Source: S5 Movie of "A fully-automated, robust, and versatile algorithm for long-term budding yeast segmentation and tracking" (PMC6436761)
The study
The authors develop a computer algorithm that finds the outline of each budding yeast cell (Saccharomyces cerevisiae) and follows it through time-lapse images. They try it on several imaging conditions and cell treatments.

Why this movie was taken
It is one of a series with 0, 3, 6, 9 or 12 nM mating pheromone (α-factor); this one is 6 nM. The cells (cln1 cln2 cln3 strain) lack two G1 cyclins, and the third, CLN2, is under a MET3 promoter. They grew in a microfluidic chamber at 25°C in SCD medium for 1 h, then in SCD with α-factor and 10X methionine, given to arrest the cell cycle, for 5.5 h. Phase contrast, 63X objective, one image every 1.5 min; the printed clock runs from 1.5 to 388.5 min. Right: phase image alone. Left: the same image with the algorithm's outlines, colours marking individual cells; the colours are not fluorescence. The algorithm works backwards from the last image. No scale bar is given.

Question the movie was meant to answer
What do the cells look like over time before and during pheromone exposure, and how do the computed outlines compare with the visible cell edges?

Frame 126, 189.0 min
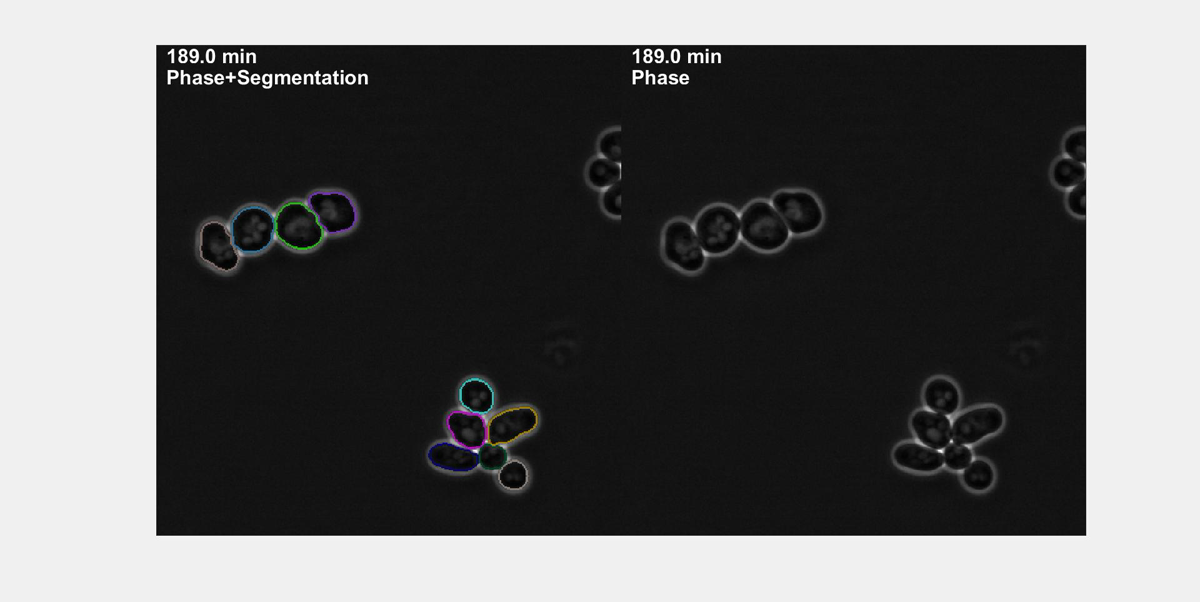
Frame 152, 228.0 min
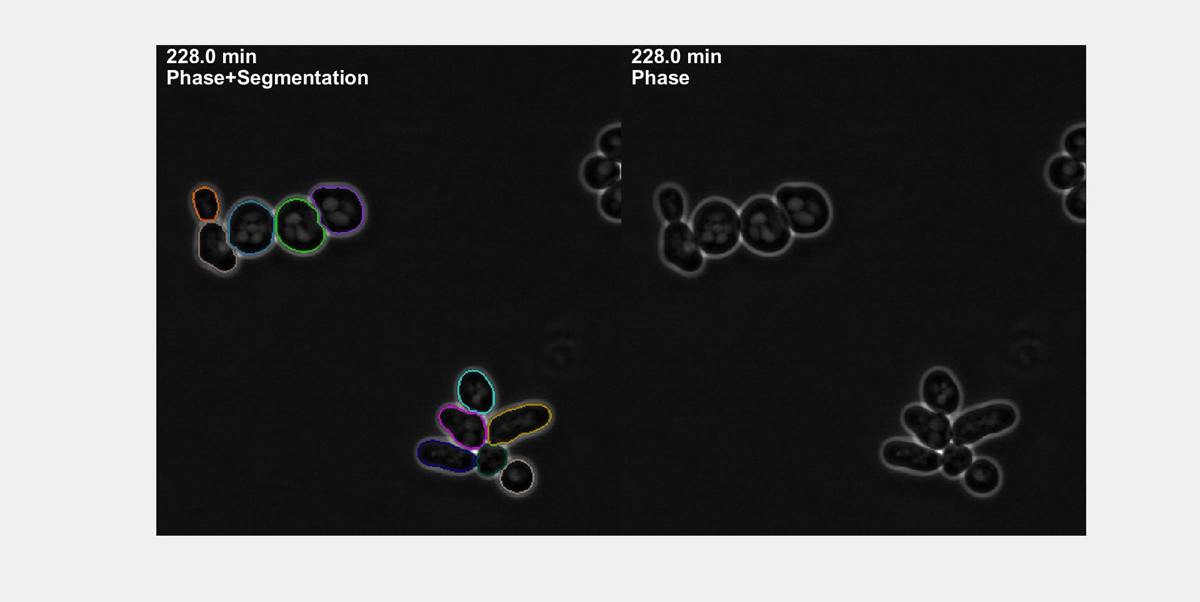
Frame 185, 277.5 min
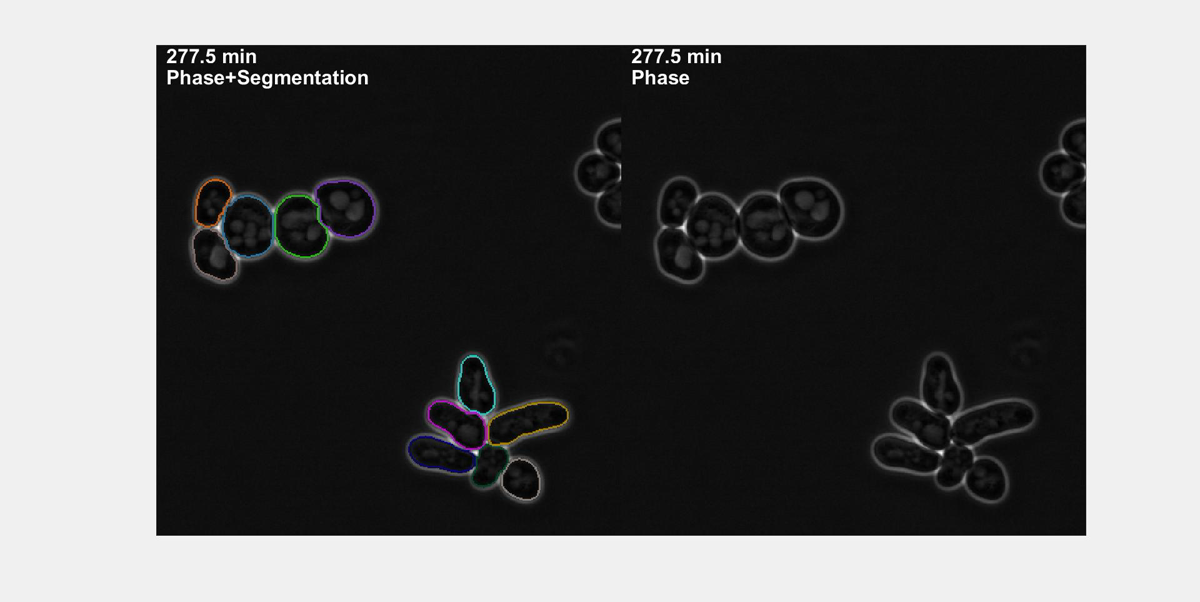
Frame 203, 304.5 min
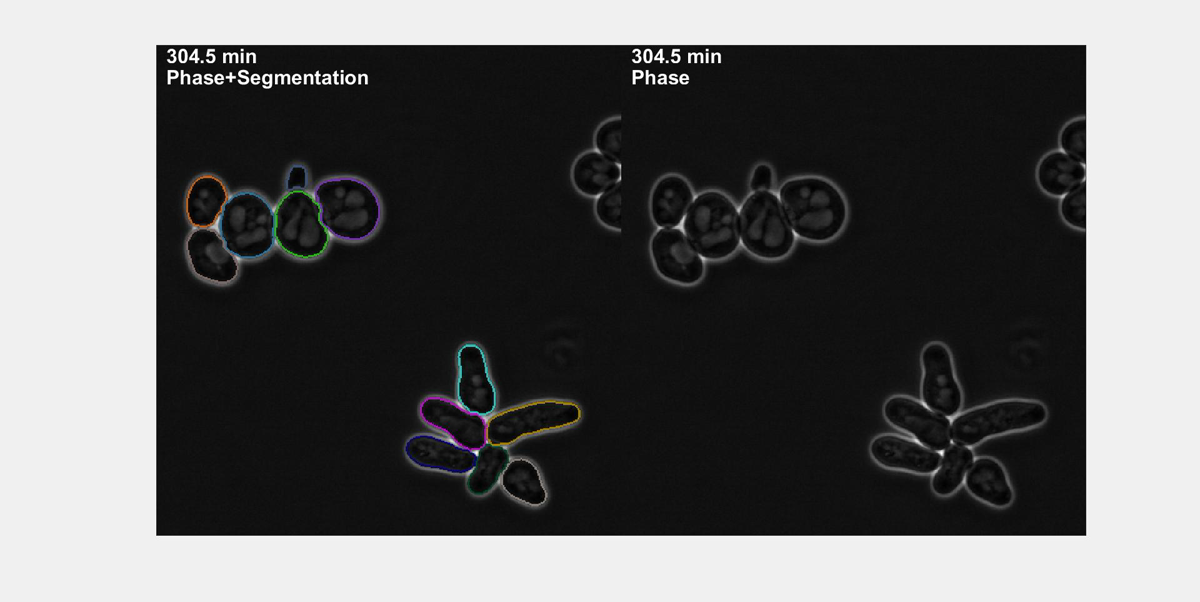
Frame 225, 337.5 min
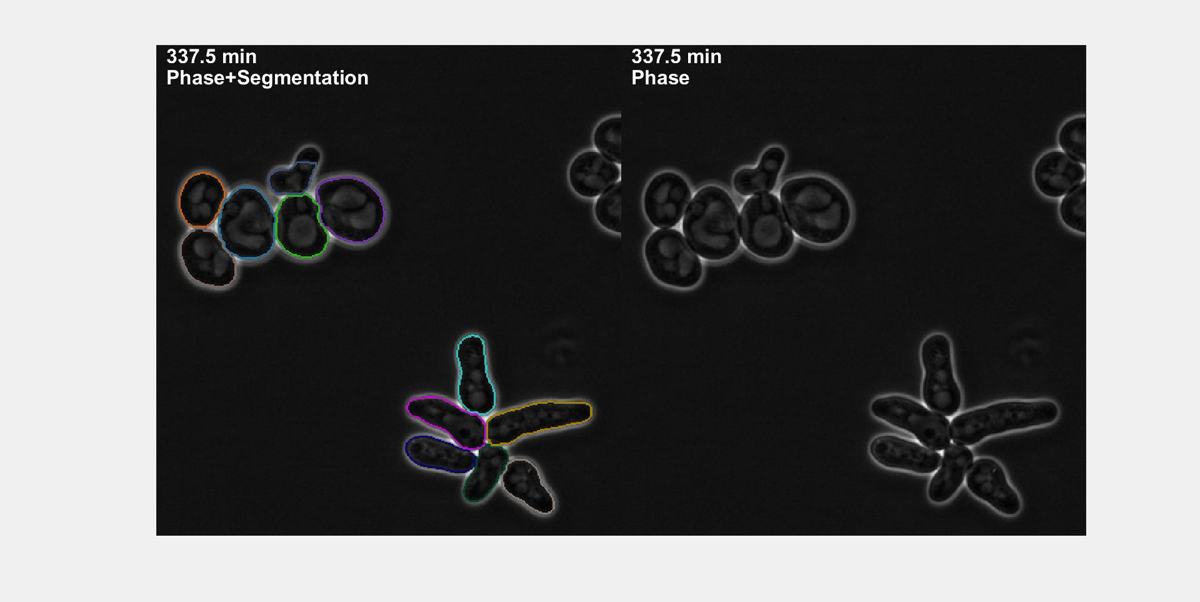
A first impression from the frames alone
Polarised growth and escape from G1 arrest look mutually exclusive at one pheromone dose. Seen: all six cluster cells elongate and none buds through 388.5 min. Late buds (about 195-202 and 291 min, perhaps one at the edge about 350 min) come only from broad cells. Known: pheromone signalling drives both polarity and, through Far1, inhibition of the G1 cyclin kinase, and Cdk1 activity represses pheromone signalling. Inference: 6 nM may lie near a threshold where cells settle into a responding, tightly arrested state or a weakly responding, leaky one. The sample is very small.

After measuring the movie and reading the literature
Elongated yeast cells rarely bud; some rounder ones do
In one film of yeast held in arrest with mating pheromone, none of six cells that stretched out budded again while two of five fully visible rounder ones did, but these are a few related cells and at another dose one pointed cell budded first and stretched afterwards.

The tests that would decide the mechanism (signalling and Whi5 reporters, a far1 mutant, many independent colonies) cannot be run on these movies, and no count here is statistically significant. 

At 6 nM the contrast is visible. None of six lower-cluster cells buds late; all become long, and the four measured end at aspect ratio 2.6-4.6. Two of five fully visible cells in the upper group bud, at about 197 and 291 min, and a genuine edge bud follows at about 351 min. The comparison gives p about 0.2 and the cells form three related groups.

'Only from broad cells' is too strong. The first late mother was kinked, aspect ratio 1.60, just before its bud. Three of the four cluster cells measured in that frame were rounder and never budded, one staying circular until 259 min. Final shapes sort the fates better than shapes at the time. The remaining three of five broad cells did not bud late either. Size does not simply explain it, though only one of four tracked cluster cells outgrew the second mother.

Without pheromone, unpolarised cells start budding again at about 240 min, with at least six late buds by frame 225. The arrest comes from methionine shutting off the only G1 cyclin, and it leaks; escape needs no near-threshold pheromone response. At 12 nM none of three projecting cells and at least two of three broad neighbours bud. At 9 nM one pointed cell buds at 171 min and elongates later; eight other measured elongated cells show no clear late bud, but neither do four measured round ones. At 3 nM no clear late bud was seen among 16 measured cells of either shape, with one undecided tip. The pattern is therefore neither special to 6 nM nor strict; where it fails, the cell buds first and polarises afterwards.

The inferred, untested reading is that a strong pheromone response adds a second brake, known to act through Far1, to a leaky cyclin shut-off. That many broad cells also stay arrested counts against a clean two-state split, and shared ancestry remains a live rival at 6 nM.

The source paper reports only increasingly irregular shapes with dose. Fig 5C shows the cluster without the chain; Fig 5D prints broad cells, one budded, beside elongated unbudded ones at 9 nM. Fig 10 was not opened. Arrested elongated growth at intermediate dose is known (PMC5546706, opened), and a sharp transition between budding and polarisation is reported (PMC4831791, abstract only). This is a small, mostly expected illustration of known biology.

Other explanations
(a) Shared lineage or starting condition: each group inherits similar residual CLN2, size or local conditions, so shape and budding correlate without cause. For: the 6 nM split follows group boundaries. Against: at 12 nM both fates occur in one colony, and Fig 5D shows both at 9 nM. About 30% as main cause at 6 nM. (b) Scoring by end shape: a cell that buds puts growth into the bud and looks rounder later. For: left chain cell AR 1.60 before and 1.33 long after budding; 9 nM mother budded first and elongated later. Against: the third chain cell and the 12 nM mothers were broad beforehand. About 15%. (c) 6 nM is specially near a threshold (first reader's inference): the mixture of shapes and budding also occurs at 9 nM (Fig 5D) and 12 nM, so a dose-specific claim is unsupported; about 5%. (d) Chance in a tiny sample: p about 0.2, cannot be excluded; overlaps with (a). About 5% alone. (e) Outline artefact: rejected, buds and shapes are in the raw phase panel.

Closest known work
Nearest that I opened: PMC5546706 (by find): intermediate pheromone gives cell-cycle arrest with elongated growth, high dose gives shmoos. Same: arrested, elongating cells at intermediate dose. Differs: in the passages read it does not score late budding by shape or use cyclin shut-off. Also opened by find: PMC5007329: dose-dependent FUS1 reporter below a shmooing threshold, bar1 cells included; not about late budding. Its reference list cites Paliwal 2007 on bimodal expression (title only). Nearest by content but NOT opened, abstract opening only: PMC4831791, a sharp transition between budding cycles and mating-induced polarisation over a narrow pheromone range. Abstract only: PMC2543107, dose determines vegetative growth, chemotropic growth or mating; PMC3352082, bistable commitment at Start. Left as possibly new: only late budding scored against shape under combined methionine and alpha-factor arrest, and the bud-then-elongate order in one 9 nM cell.

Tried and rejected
Outline-derived area and AR: small gaps between cells also register as regions and some cells (pale outlines, border, touching) are missed, so counts are of measured cells only. Size as sole cause: all four tracked cluster cells exceed the first late mother's area, but only one exceeds the second's, so size is weakened, not excluded. Pooled significance test: not made, because cells are related, magnification differs, and 3 and 9 nM broad cells do not bud. 9 nM and 3 nM budding was scored by eye on sampled frames, not frame by frame. First script failed on a missing module. Tip constriction at 3 nM and a side bump at 9 nM left undecided.

